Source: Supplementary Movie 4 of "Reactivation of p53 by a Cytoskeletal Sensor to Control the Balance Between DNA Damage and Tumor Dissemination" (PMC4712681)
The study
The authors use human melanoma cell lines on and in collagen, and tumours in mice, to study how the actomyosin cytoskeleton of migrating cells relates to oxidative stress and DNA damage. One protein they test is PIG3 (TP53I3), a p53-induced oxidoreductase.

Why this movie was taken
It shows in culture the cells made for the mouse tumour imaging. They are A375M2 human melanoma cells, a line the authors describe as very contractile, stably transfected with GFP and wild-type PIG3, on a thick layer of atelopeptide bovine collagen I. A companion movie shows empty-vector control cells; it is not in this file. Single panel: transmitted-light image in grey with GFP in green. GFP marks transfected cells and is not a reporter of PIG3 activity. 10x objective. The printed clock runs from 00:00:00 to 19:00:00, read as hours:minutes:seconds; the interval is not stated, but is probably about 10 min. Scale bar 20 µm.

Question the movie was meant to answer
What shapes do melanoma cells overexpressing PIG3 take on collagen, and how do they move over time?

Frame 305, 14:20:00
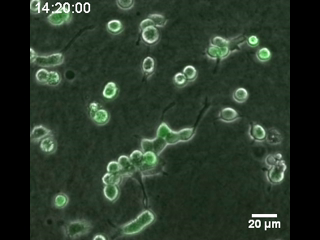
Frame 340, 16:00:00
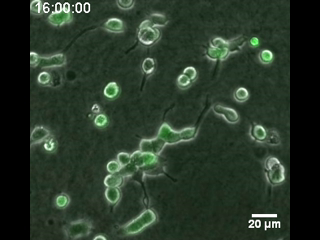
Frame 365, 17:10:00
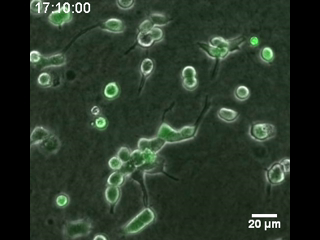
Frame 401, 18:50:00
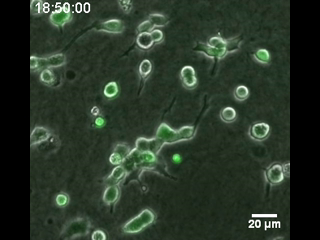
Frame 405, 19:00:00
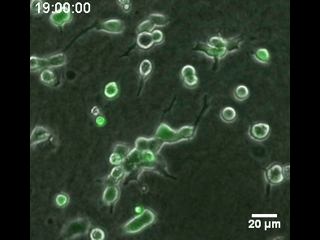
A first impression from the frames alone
A cell anchored for 15 h rounds, pinches into two near-equal lobes, re-merges and loses its pointed attachments. Seen: the cell keeps two pointed ends for about 15 h, is round by 15:30-15:40, is a club at 16:00 and two lobes on a thin neck at 16:20. The dumbbell changes direction by 16:50, is one body at 17:10 and becomes a point-free sphere by 18:00. The order (rounding, elongation, equatorial pinch, regression) is what a failed cytokinesis would give. The lobes look about the right size to add up to the final sphere. The odd features are the asymmetric club before the pinch, the swivelling axis, and the switch from anchored to fully round afterwards. Inference: either a furrow regressed and left a binucleate cell, or an unstable high-tension cortex drove cytoplasm between two lobes without mitosis. Single event.

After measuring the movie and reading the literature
Melanoma cell nearly splits, then looks single again
One melanoma cell that had sat pinned to the gel for fifteen hours let go, pinched almost in two, swung its halves about and within two hours looked like one round cell again; a failed division is the likeliest cause, but neither division nor true rejoining was tested.

First, the limits. This is one event in one cell. No DNA or membrane label exists, so neither a mitosis nor a true rejoining could be tested, and three indirect tests (volume, lobe size, absence of an internal line) failed their own controls.

The outline sequence itself is real. For fifteen hours the cell sits on collagen with two pointed ends. By 15:30 it has let go and is round; at 15:50 a narrow tail emerges on one side; by 16:20 there are two bodies on a thread-like neck. The pair swings, the neck thickens, and at 17:10 there is one outline. From 18:00 to 19:00 it is steadily near-circular in 7 of 7 frames, with the texture of a single neighbouring cell.

The likeliest account is a division that furrowed almost fully and regressed. The swivel is ordinary: sisters swing about each other in the empty-vector control. Rotating daughters ending as one round cell are described in tumour spheroids (PMC5438690), and fusion of presumptive daughters on soft gels (PMC4571092). 

Three things count against it. Only about 20 min pass between letting go and elongating, short for mitosis. The first bulge is one-sided, and the pinch took about 40 min, slower than the 10-20 min of two divisions followed in movies 2 and 3. These features suit a non-dividing cell that streams into a bulge and draws back.

The third point is a counterexample. In movie 2, two of two divided pairs looked single and then reopened, one of them on and off for eight hours. That body was near-round in 24 of 45 frames, with runs of up to six frames; the target's run is seven. It fluctuated more than the target, but the ranges overlap. A known pair in this movie also became a capsule with no clear internal line. Volume does not help: the target fell about 19% from its early value and 33% from its peak, while an unchanged neighbour rose 40% in the same measure. 

Figure 7 and Supplementary Figure 6 do not plot division outcome, and the keyword passages read do not mention it. Nothing ties the event to PIG3.

I put failed cytokinesis at 42%, hidden daughters at 28% and an interphase squeeze at 28%. What remains new is only the setting. A DNA label at 16:20 would show whether it divided; a membrane label after 17:10 would show whether it rejoined.

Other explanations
1. Completed division with daughters stacked or compacted, only looking like one: about 28%. For: 2 of 2 divided pairs followed in movie 2 looked single and reopened; there, 24 of 45 frames were near-round (axis ratio under 1.15), with runs up to 6 frames, almost as long as the target's 7. A known touching pair in this movie (pair C) became a capsule with no clear internal line, and a control pair did so and separated. Against: the movie 2 body fluctuated (axis ratio 1.03-1.47, texture 0.061-0.167) while the target was steady; pair C stayed elongated (2.05-2.28) and pair A 1.25-1.50. Ranges overlap, and only 110 min follow 17:10, so it is not excluded.
2. Interphase squeeze: after releasing its anchors the cell pushed out a bulge, streamed into it and drew back, no mitosis: about 28%. For: short round phase, one-sided tail then club, slow filling. Against: the neck becomes almost a thread, and no second cycle follows.
3. A second cell arriving: under 2%; the outline is continuous through 15:50-16:10.
4. Drift, splice or focus artefact: under 1%; continuous clock, steady neighbour, sharpness not lost.

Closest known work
Nearest: PMC5438690 (passages opened). Same: at a spheroid's edge the two daughters move, the division axis rotates and a single round cell is seen at 50-64 min; read as failed cytokinesis with binucleation. Differs: mammary, HEK293 and HeLa spheroids, with mitotic markers. Left as new: only the setting, one A375M2 cell on collagen after loss of anchors, with a one-sided start.
PMC4571092 (passages opened): on soft gels fibroblasts furrow, form a midbody, then presumptive daughters fuse; about 23% fail. Differs: normal fibroblasts, polyacrylamide, long midbody stage.
PMC3741384 (passages opened): detached mouse cells stay as dumbbells; on re-attachment some lose the constriction and become binucleate. Differs: cell type, suspension.
PMC8423822 (passages opened): A375-M2 bleb-based migration in channels; no pinch and re-merger in the passages read. 
PMC4328143: search abstract only, contractility-induced stable blebs.

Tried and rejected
Volume conservation as proof of one cell: rejected, the unchanged neighbour drifts 40% and the control division loses volume in the same measure. Final diameter against lobe diameter: rejected, lobe fits unstable. Absence of an internal line: rejected, a known pair can lack one (pair C). Steady roundness: favours one cell but overlaps the movie 2 pair. Ring-radius irregularity: uninformative, the single neighbour scored higher (0.24-0.29) than the target (0.17-0.20). Integrated green: rejected, it jumps from 1,257 to 3,924 with neighbours in the box. Loose segmentation merged neighbours in some frames. Contact with the dark forked tip: none resolved. Swivel as abnormal: rejected. PIG3 link: one event, untestable; literature search gave nothing on point.

